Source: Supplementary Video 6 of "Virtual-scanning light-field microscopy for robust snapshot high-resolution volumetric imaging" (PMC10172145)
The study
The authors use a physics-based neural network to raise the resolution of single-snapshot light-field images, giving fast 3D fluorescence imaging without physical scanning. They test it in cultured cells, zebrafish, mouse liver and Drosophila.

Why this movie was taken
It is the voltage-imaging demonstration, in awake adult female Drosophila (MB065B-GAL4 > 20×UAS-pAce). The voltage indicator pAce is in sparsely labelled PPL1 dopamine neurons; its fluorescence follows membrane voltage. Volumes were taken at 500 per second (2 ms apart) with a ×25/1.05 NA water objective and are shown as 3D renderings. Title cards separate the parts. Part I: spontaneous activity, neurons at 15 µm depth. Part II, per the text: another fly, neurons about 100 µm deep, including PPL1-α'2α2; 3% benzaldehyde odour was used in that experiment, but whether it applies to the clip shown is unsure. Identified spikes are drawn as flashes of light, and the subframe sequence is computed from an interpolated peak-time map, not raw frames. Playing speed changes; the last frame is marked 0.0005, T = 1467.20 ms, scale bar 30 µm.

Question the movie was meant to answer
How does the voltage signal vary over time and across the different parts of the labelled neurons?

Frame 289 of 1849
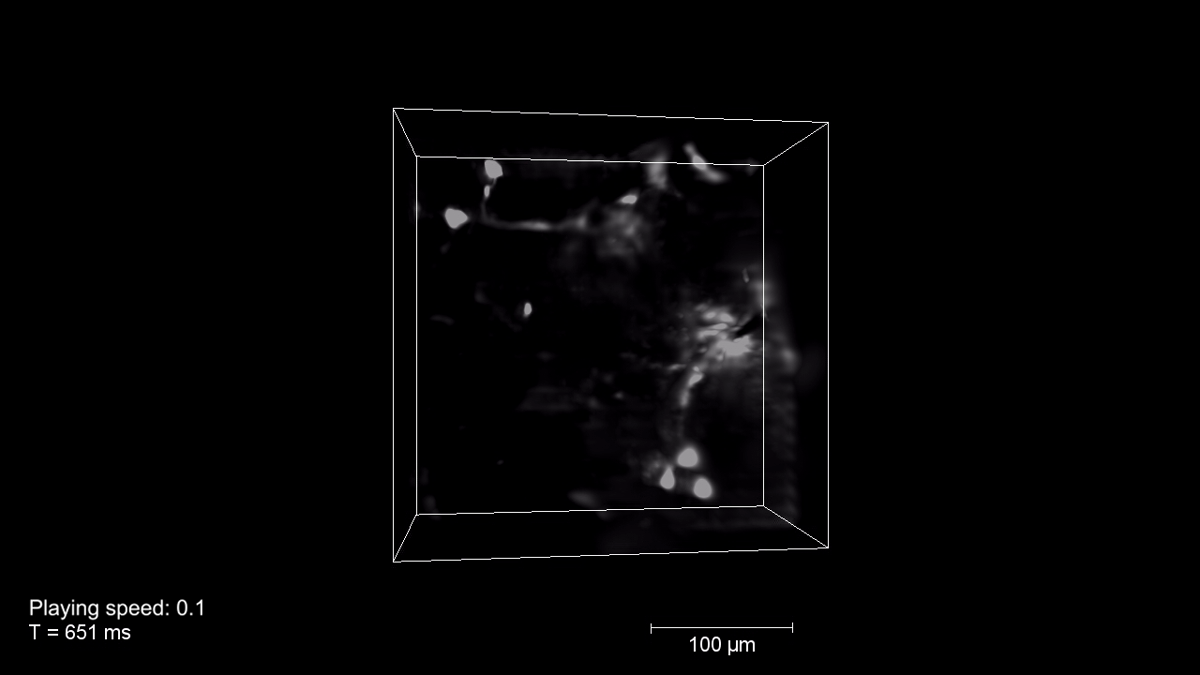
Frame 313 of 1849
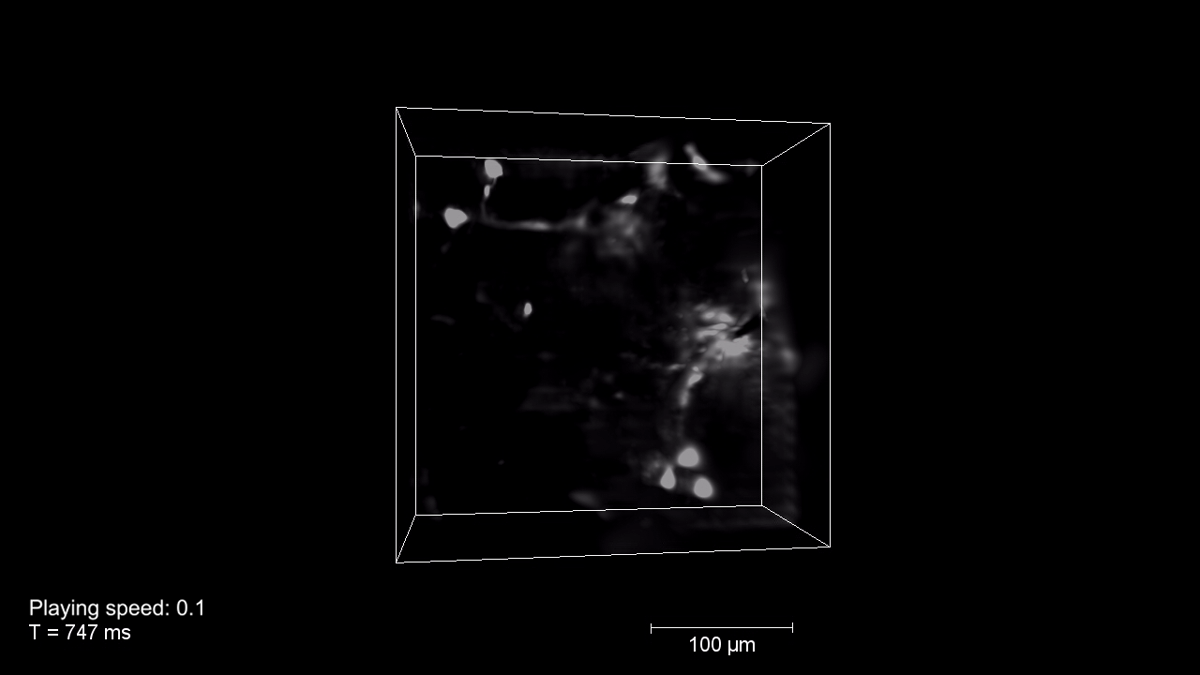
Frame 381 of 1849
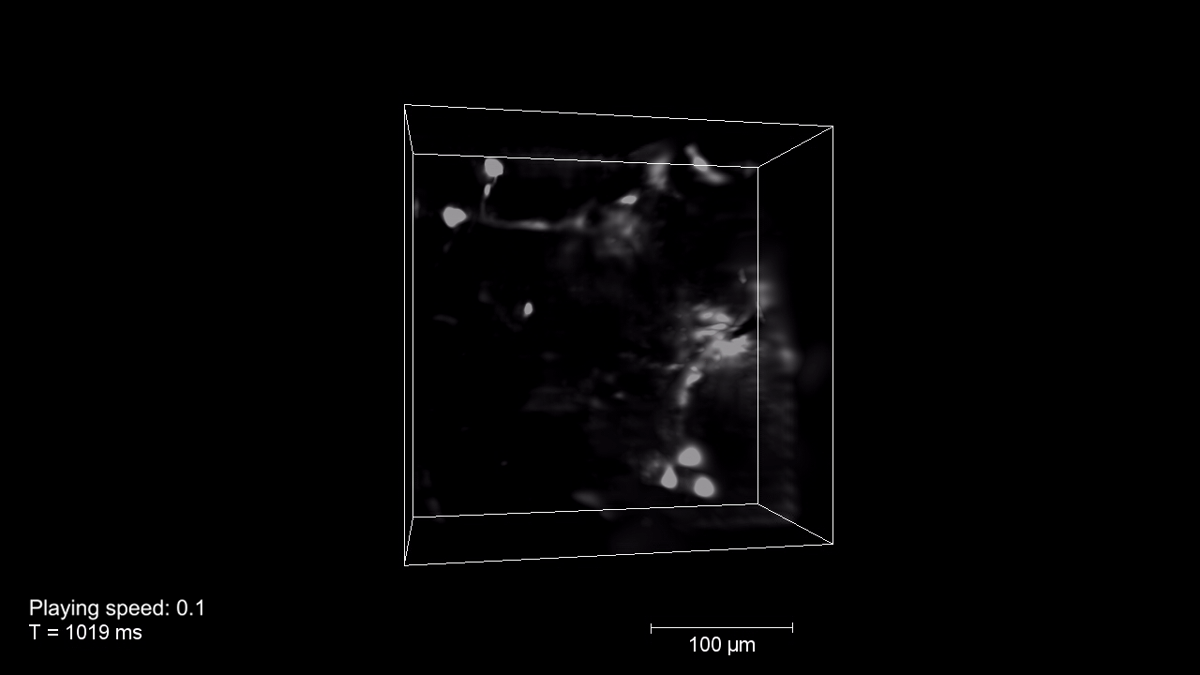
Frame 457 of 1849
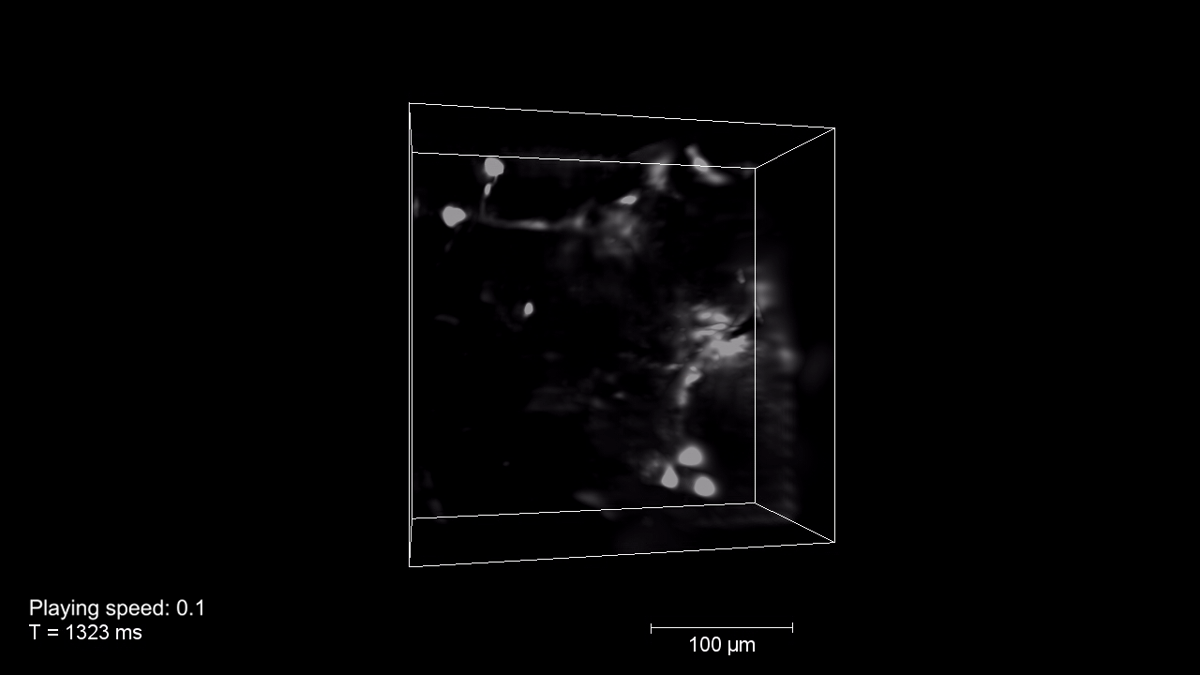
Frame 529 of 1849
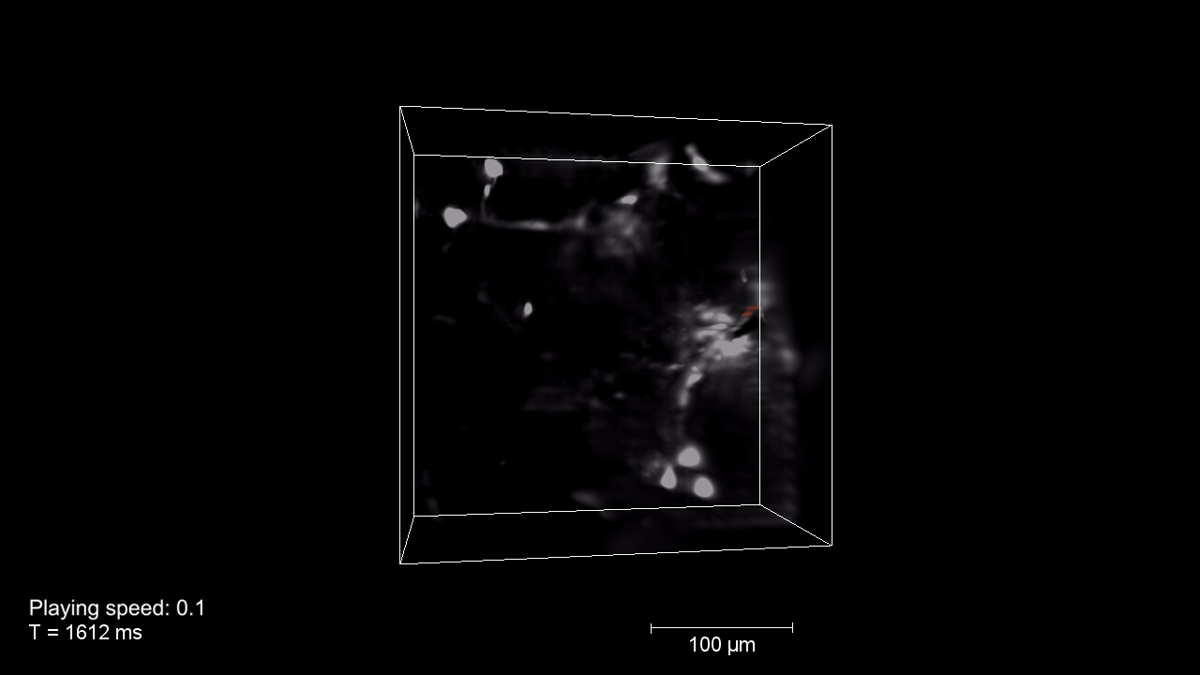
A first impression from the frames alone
The strip beside the clustered somata is repeatedly marked one displayed moment (16 ms) after an arbor event. The notes place clear strip marks at 234, 1275, 1595, 2908 and 3581 ms. Each follows an arbor mark one displayed step earlier (218, 1259, 1579, 2892 and 3565 ms). The arbor is marked at about 20% of moments, so five of five would be rare for unrelated events (about 0.0003, ignoring bursting and post hoc choice). A faint trace at 2829 ms does not follow the rule. The lag is too long for ordinary conduction over less than 100 µm. It could reflect spike doublets, a second cell driven through a synapse, a slow somatic after-potential, or small tissue movement showing at soma edges. If each drawn moment pools several volumes, the true lag could be much shorter.

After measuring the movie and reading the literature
Soma-side flashes cluster with arbor flashes, direction unclear
In one fly, flashes beside two dopamine-neuron cell bodies came one sampled moment after an arbor flash in 9 of 12 clear cases, but an arbor flash also came two moments later in 9 of 12, so the record shows clustering and not a 16 ms delay from arbor to cell body.

The first reader saw a strip between two clustered dopamine-neuron cell bodies light just after the arbor, five times of five, and thought of doublets, a driven second cell or a slow somatic response. The test this needs, a 2 ms correlogram with motion traces, cannot be run here, and the available direction test came out against it.

The five pairs are in the pixels, but they are a selection. I counted 12 clear strip marks, 16 with faint ones. An arbor mark precedes by one sample in 9 of 12 (9 of 16), where 2.75 of 12 are expected. An arbor mark also FOLLOWS by two samples in 9 of 12 (12 of 16), and precedes by four in 9 of 12. The difference between the two orders is zero (p=0.65). In frame 309 the strip lights with a large arbor spike; in 833 it lights, faintly, before one. Only 9 of 71 arbor marks are followed by the strip, regardless of their strength. Without the reader's five, the one-sample lead is 4 of 7 or 4 of 11 (p=0.053, 0.23).

Several results favour the reader. For the clear marks the lead beats circular shifts (p<0.004) and local jitter (p=0.038 to 0.0005); at other thresholds short-range jitter does not reach significance (0.17, 0.22). So strip and arbor do cluster.

The 16 ms is the decoding stride: labels advance 16 ms per four movie frames, while spikes last about 5 ms (Fig. 6f). As a control, 16 of 26 circled spikes in Fig. 6e meet a strong arbor mark at zero offset. Of the five antecedent arbor marks only the one at 218 ms is circled (by eye).

What remains is a spacing of three samples, 48 ms or an alias. The anatomically separate upper-left arbor shares it with the main arbor, and the strip follows that arbor too (5 of 12, p=0.007), so the relation is not private to one neuron. Cause is untested. Burst firing fits closely spaced spikes in Fig. 6e; a common fluctuation fits a dim gap beside bright somata. Against the latter, I saw no displacement and the upper-left somata do not light with the strip, though the grey base may be static. A simulated 40 ms filter does not produce the spacing.

The paper shows no soma trace for this fly. In the nearest work, voltage spreads through a related neuron in about 1.5 ms. I conclude: clustering in one clip, no demonstrated delay.

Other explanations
1) Rhythmic or burst firing with the strip at another phase: FOR Fig. 6e has spikes 35-80 ms apart, and the comb; AGAINST 4 of 5 antecedents are not circled spikes and the somata stay dark. About 30%. 
2) Common fluctuation of position, brightness or reconstruction acting on a dim gap: FOR grey 51-76 in the marked pixels versus about 158 at the soma peak, comb shared by two arbors, negative excursions in Fig. 6e; AGAINST the third soma moves no more than about 0.17 px (roughly 0.1 um) at strip frames, no same-frame marks on the upper-left somata, and Fig. 6d's second region is flat. The motion test is weak: the grey base may be static. About 35%. 
3) Chance plus post hoc selection within shared epochs: FOR p=0.17-0.22 with +-3 jitter at two thresholds; AGAINST p=0.038 at the middle one and circular-shift results. About 20%. 
4) One-way slow conduction or after-potential: AGAINST lag -2 equals lag +1, and related cells conduct in 1.5-2 ms. About 4%. 
5) Second cell driven by a synapse: cells cannot be separated here. About 8%. 
The rest is unassigned. Filter simulation: a 40 ms median high-pass gives the lag-1 shortage for correlated noise (0.51-0.63 vs 0.62) but not the lag-3 excess (at most 1.02 vs 1.55).

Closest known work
Nearest opened: PMC11525173 (passages): pAce imaging of PPL1 neurons and MBONs; spontaneous bursts; 846-spike average in an MBON spreads from beside an axon branch to soma and dendrites starting about 1.5 ms before the dendritic peak. Same sensor and circuit; far shorter delay, different cell. PMC10172145 (source, opened): 2 ms delay within one PPL1 neuron of another fly. PMC5830414 (passages): PPL1 spikes and bursts (<20 ms intervals), motion correction, same 40 ms filter; no soma lag. PMC4433181 (passages): model of distal spikes filtered at a fly motoneuron soma. PMC6395010 (passages): light-field calcium and voltage imaging of fly brain; probes too slow. PMC7456658: search opening only. Left as new: only an undirected, unexplained clustering in one clip.

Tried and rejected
Correlograms, circular shifts, jitter, exclusion of the five, direction test, stalk added to arbor, separate arbor as control. My first count gave too much weight to faint non-following marks; 4 of those 7 are faint (633, 641, 833, 953). Fixed-phase rendering artefact: arbor 26/24/21 over the three frame phases, not supported; but the strongest arbor marks are 15/12/4 (p=0.04, uncorrected) and one upper-left soma has a 74 ms period (p<0.004, uncorrected), so a rendering or periodic effect is not fully excluded. Filter simulation fails for the lag-3 excess. Displacement: the first soma's track was contaminated by flashes or box lines. One circled spike near 3.34 s has no arbor mark in the nearest frames.

